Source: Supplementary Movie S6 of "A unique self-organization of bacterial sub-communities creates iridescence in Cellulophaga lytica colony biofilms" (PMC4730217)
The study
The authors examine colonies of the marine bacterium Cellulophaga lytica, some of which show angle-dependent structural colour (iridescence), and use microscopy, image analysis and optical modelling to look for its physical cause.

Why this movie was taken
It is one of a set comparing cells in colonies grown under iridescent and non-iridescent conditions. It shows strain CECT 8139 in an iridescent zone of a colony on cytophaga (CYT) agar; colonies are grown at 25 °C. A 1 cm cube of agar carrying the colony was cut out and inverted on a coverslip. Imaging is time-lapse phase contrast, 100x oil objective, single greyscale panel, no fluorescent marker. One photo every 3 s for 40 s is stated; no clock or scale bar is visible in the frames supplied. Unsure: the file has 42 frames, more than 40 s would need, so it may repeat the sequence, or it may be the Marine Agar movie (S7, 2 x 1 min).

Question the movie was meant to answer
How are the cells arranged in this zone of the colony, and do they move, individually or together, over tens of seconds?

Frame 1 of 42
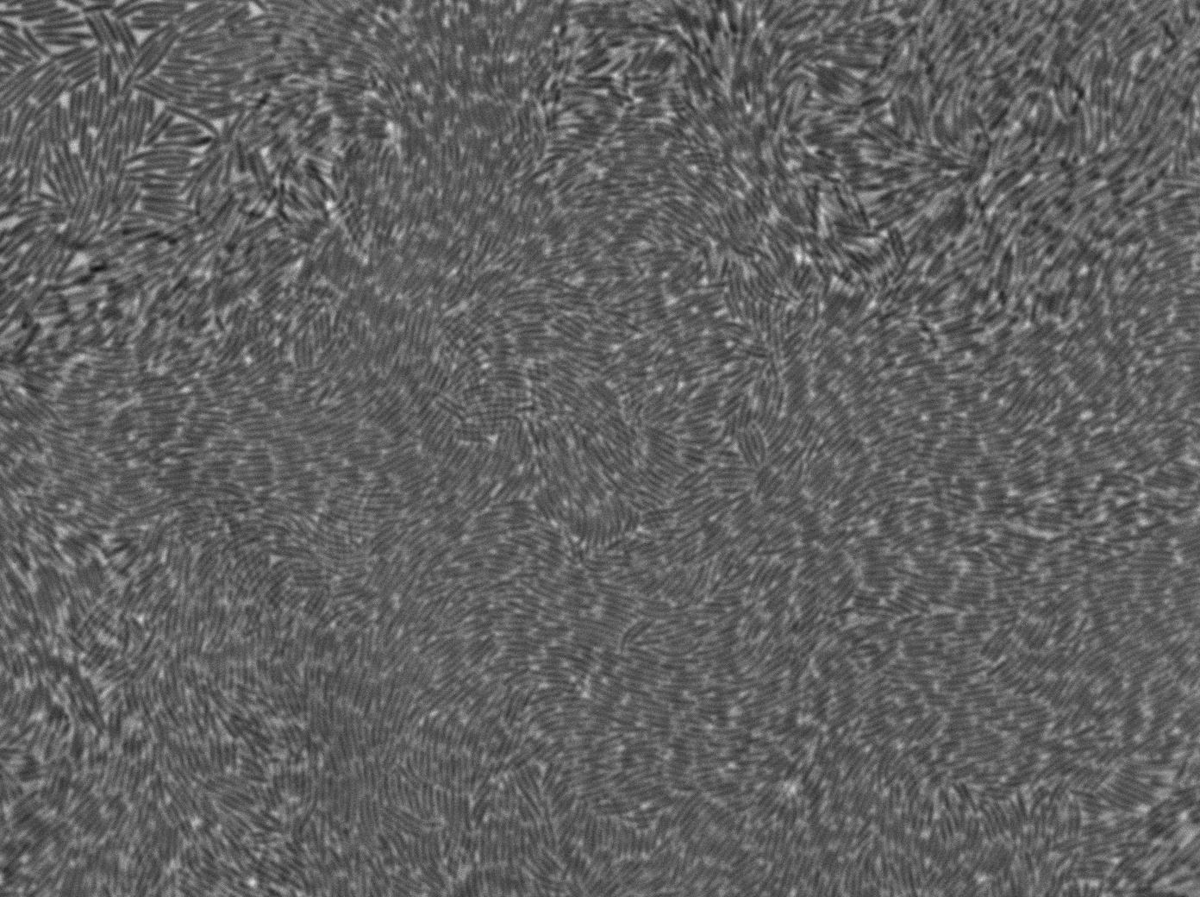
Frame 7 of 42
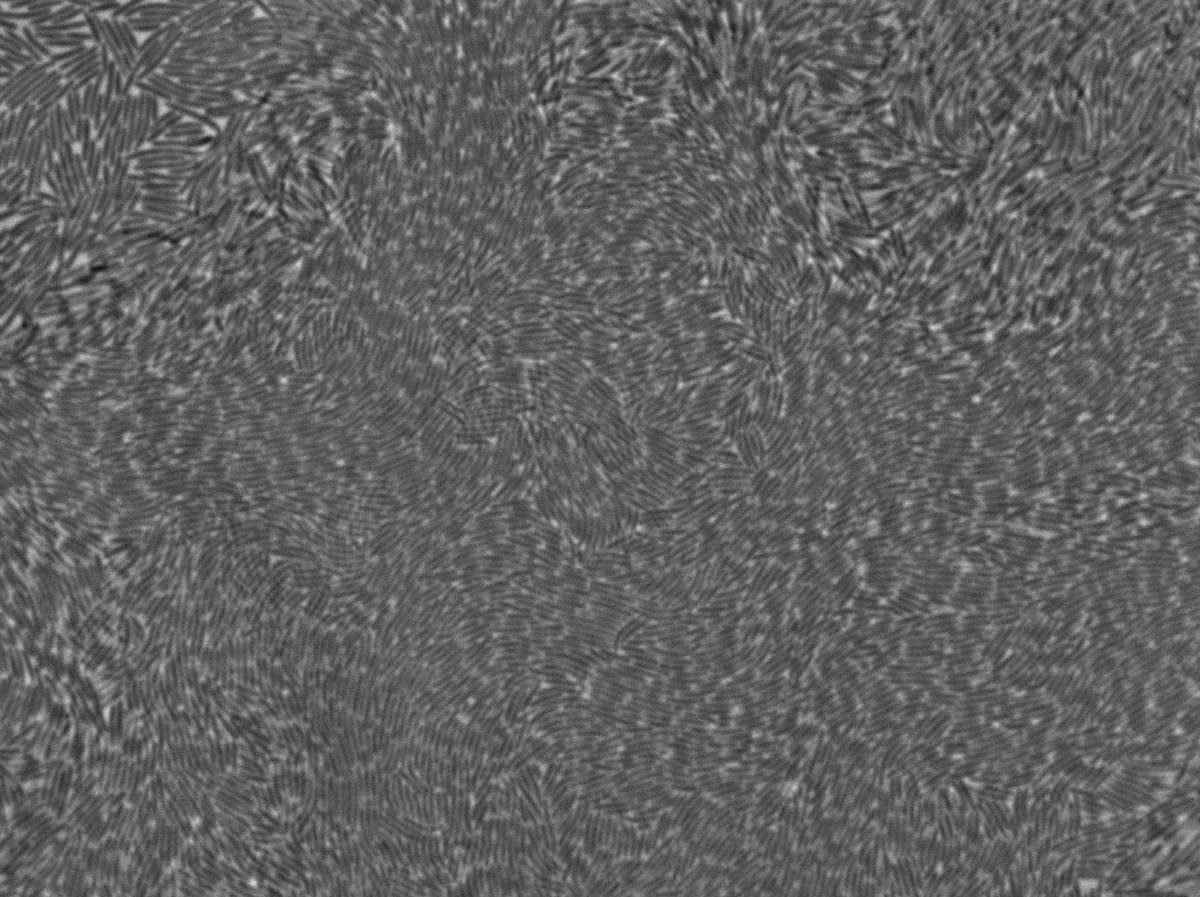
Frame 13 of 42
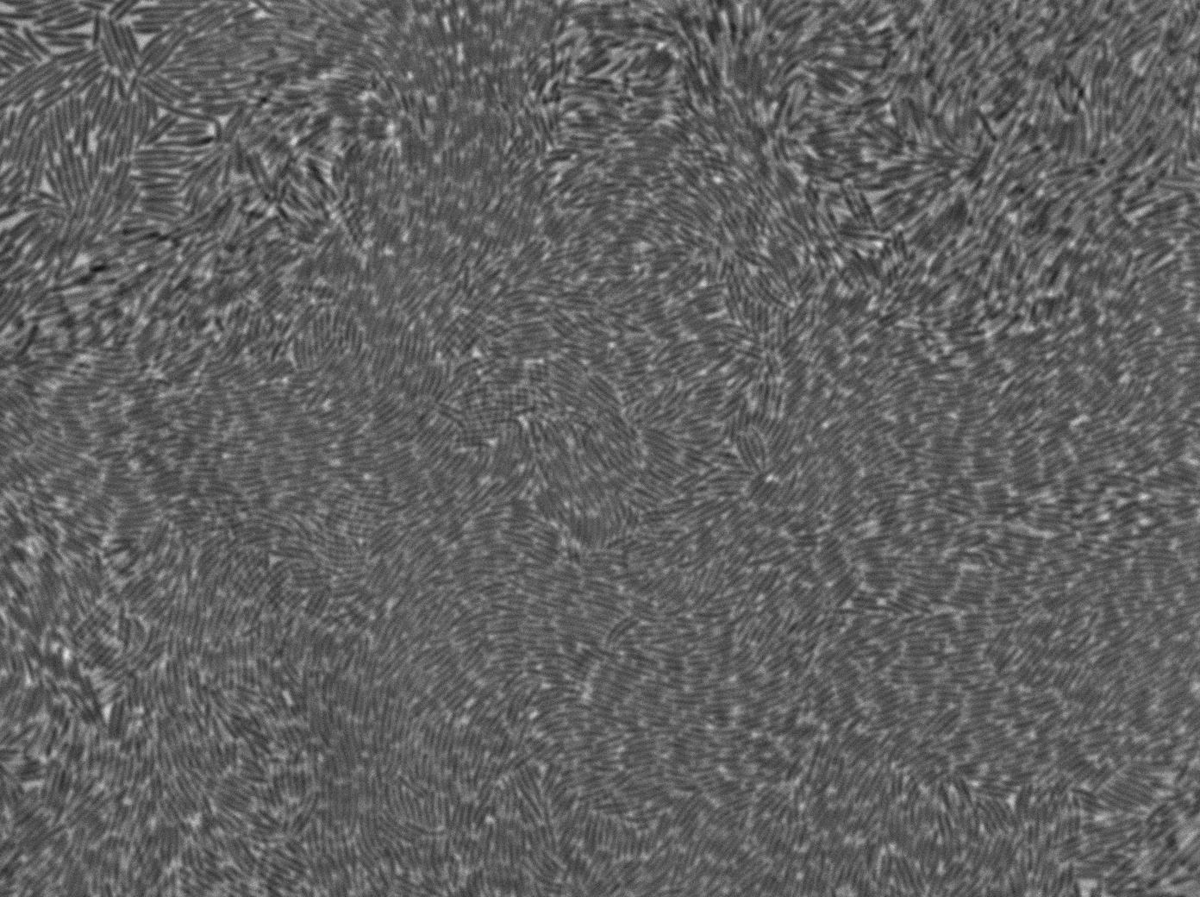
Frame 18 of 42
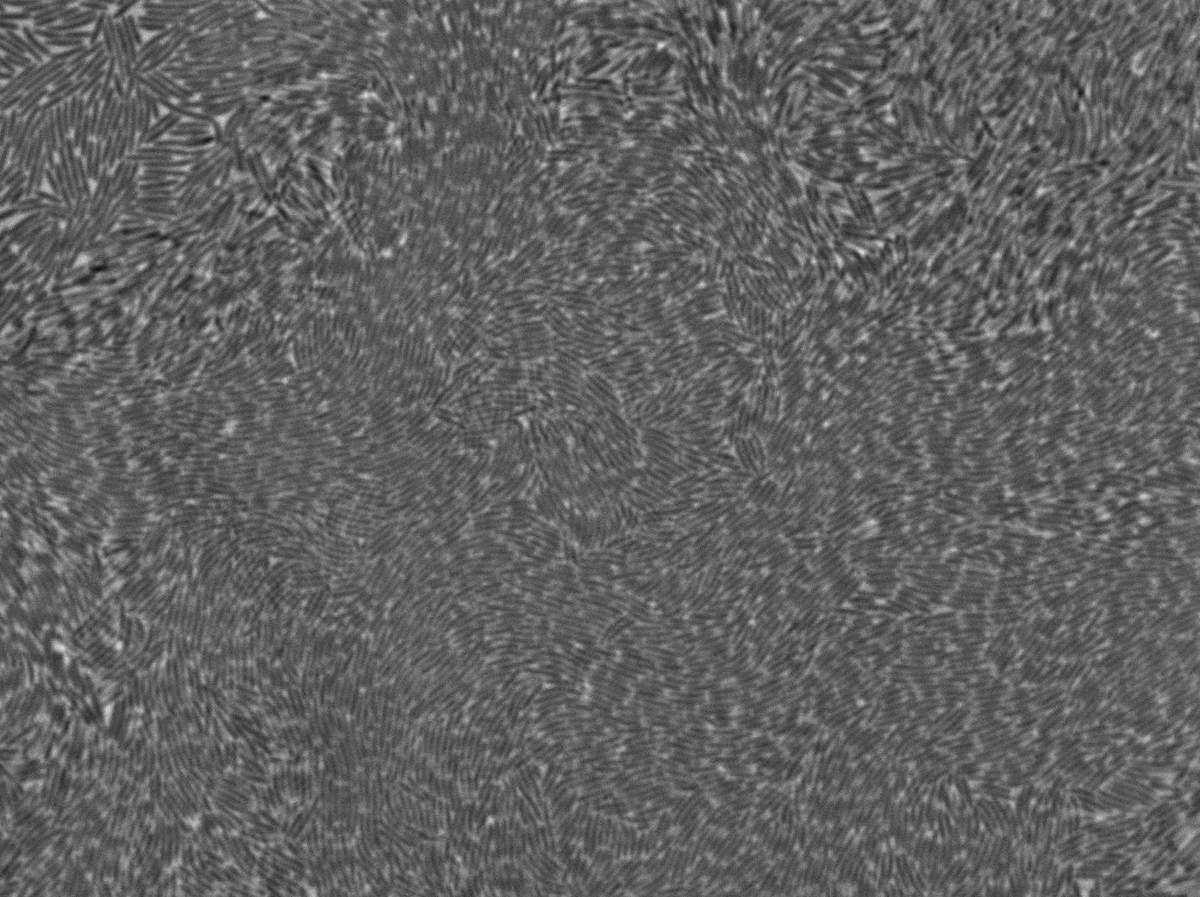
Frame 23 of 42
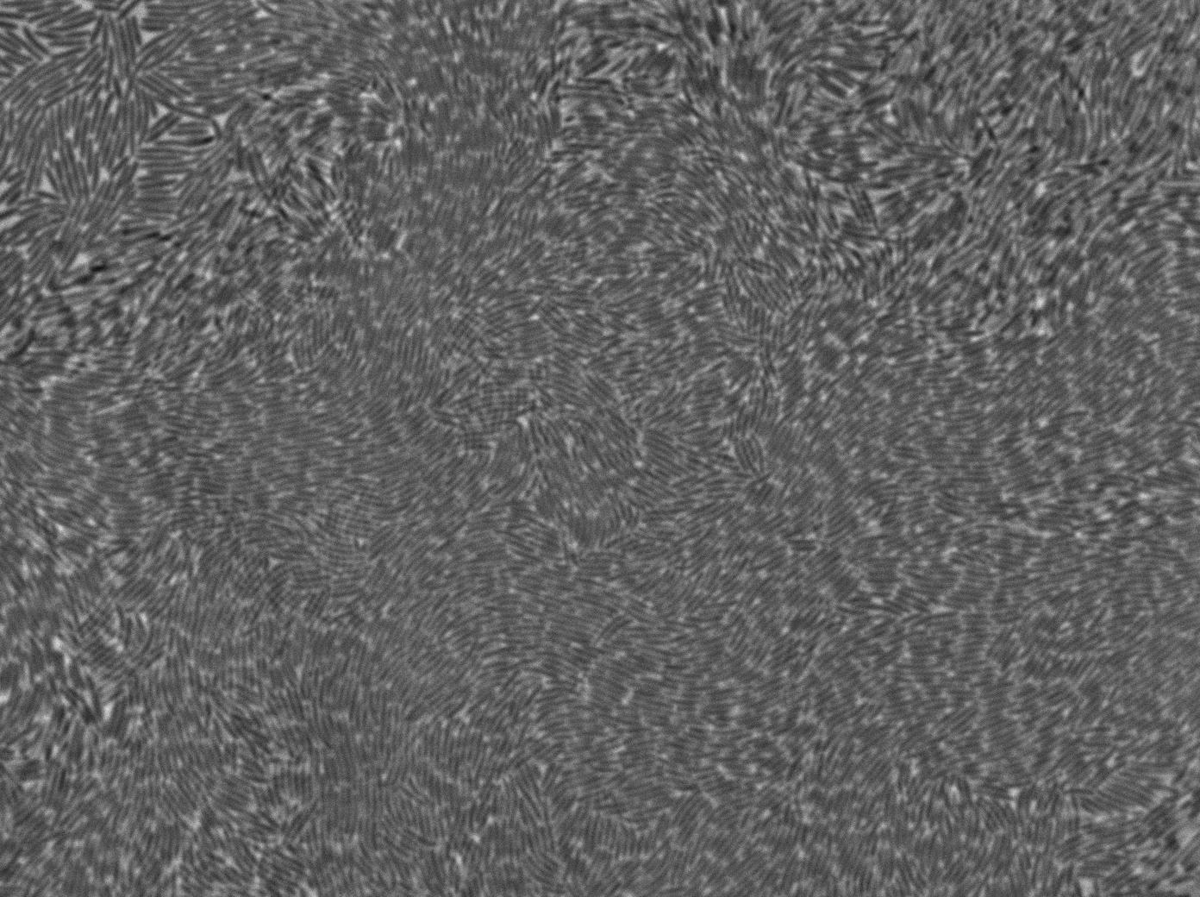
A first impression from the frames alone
Each band travels one way although its parallel packing alone sets no direction. Seen in frames: each band has one net direction, kept to the last frame with no reversal, while another band runs the opposite way. Established: side-by-side alignment of rods is head-tail symmetric, and many gliding bacteria can reverse. Inference: rods within a band may have sorted by direction or coupled their motors through contact or shared matrix, or a minority may be pushing passive neighbours along. Single rods in the dense sheet were not followed, so hidden counter-moving rows are not excluded.

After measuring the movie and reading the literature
Packed gliding bacteria share one direction per band
In one short movie of a shimmering marine bacterial colony, three bands of tightly packed rods each flow one way along the rods' own axis, with 479 of 580 sampled lines moving forward, 92 too slow to call and only 9 going against their band.

What cannot be answered comes first. The cause of the shared direction needs labelled single cells, a polarity marker, minutes of recording and a motor-off control. None exists here. The movie covers about one cell length of travel or less, and its frame interval is uncertain threefold.

What is seen: three large bands of rods wind through one field, two down-left and one up-right, and 429 of 439 band windows are forward in all four time epochs. Drift and repeated frames are excluded. In fast windows the cells lie along the flow.

Could opposed lines hide inside a band? In non-overlapping windows, 479 of 580 lines move forward, 92 are too slow to call and 9 run against the band. The same test found 51 of 66 planted reversed lines and wrongly called 3 of 309. Hidden counter-traffic in these bands is therefore rare, probably below about 4%. Lines differ little in lasting speed, 0.07 to 0.11 px per frame, in a test that recovered planted differences.

Several results weaken this. Only 72% of lines in moving windows were clearly forward in all three epochs and 3% changed sign. Outside the main bands 39 of 701 moving windows flipped or turned, counting the whole field. In S8, also iridescent, counter-moving lines were 7-14% in moving zones and 29% in the slowest. S7 could not be scored. The two non-iridescent movies show no streams, which argues against drainage after cutting and inverting the agar but does not exclude it, since medium or strain also differs.

So the observation is confirmed for three bands in this movie and is not shown to be general. The premise that parallel packing sets no direction is established knowledge. The proposed causes, sorting, coupling or a pushing minority, cannot be told apart; low slip mildly favours coupled or carried cells over independent gliders (inference).

The source paper says collective motion is seen only in iridescent conditions and measures none of this in the text and Figures 1, 3, 4 and 5. The same group's 2012 paper already describes coordinated groups, and reverse movements at edges. Polar order on top of parallel packing is better shown in Myxococcus, with a polarity marker. What remains new is a small measurement: the flow map, the counter-line count and the slip in one C. lytica field. A new case of a known kind, of modest interest.

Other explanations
1. Mixed traffic with a net bias. For: S8 counter-lines, 3.2% sign flips here. Against: 9/580 lines, in an assay that finds 51/66 planted ones. Probability 0.05 for the three S6 bands, perhaps 0.3 for parts of S8.
2. Passive flow from cutting and inverting the agar. For: no motor-off control; S9 and S10 differ in medium or strain, so they are imperfect controls. Against: no decay, opposed bands beside slow zones, flow along cell axes, no streams in S9 and S10. Probability 0.15.
3. Direction sorting, motor coupling through contact or matrix, or a pushing minority (the first reader's three). All give the same image; low slip mildly favours coupling or passengers over independent gliders. Cannot be separated.
4. Bands reverse later. For: the 2012 legend for this strain at colony edges reports reverse movements; some patches turn here. Against: nothing beyond about one cell length of travel. Open.
5. Drift, focus or repeated frames: drift and repeats excluded; opposite flows in one field also exclude drift.

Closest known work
Nearest: PMC3531331 (opened), same strain and laboratory: cells move singly and in coordinated groups and larger clusters; reverse movements at edges; no gliding cells on sNA or in CIP 103822. Left as new: flow map, counter-line count and slip for three bands in one movie.
PMC11754464 (opened): Myxococcus xanthus layers show local polar order on top of nematic order, tied to flow and reversal rate. Same idea, stronger evidence with a polarity marker; different bacterium and motor.
PMC8481357 (opened): F. johnsoniae microcolonies move as units, with about a third of base cells estimated to act together; bears on a pushing minority; different geometry.
PMC10425352 (opened): suggests directional flow of C. lytica aligns cells; no flow field in passages read.
PMC12376047 (opened): C. lytica carries non-motile bacteria, so passengers are possible.
PMC7918930 (opened): sparse GFP labelling in F. johnsoniae colonies, the needed type of test; no stream polarity found.
PMC7784876 (opened): IR1 predation; no stream polarity found.

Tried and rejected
Window correlation alone was not trusted, since opposed lines could average out; line kymographs with time-reversed controls were added. The first control kept only lines already moving forward, which flatters it; it was repeated without that filter and detection fell from 413/483 to 51/66, with false calls rising to 3/309. My earlier wording, nearly every row, was too strong: 92/580 lines are still. My earlier one to two cell lengths was too generous given the long rods in Fig. 4c. 75 candidate counter-lines did not persist at one position in all epochs; the few viewed look near-stationary or mixed. S7 as one movie was rejected because it is spliced. A combined run on all other movies gave no output and was split.

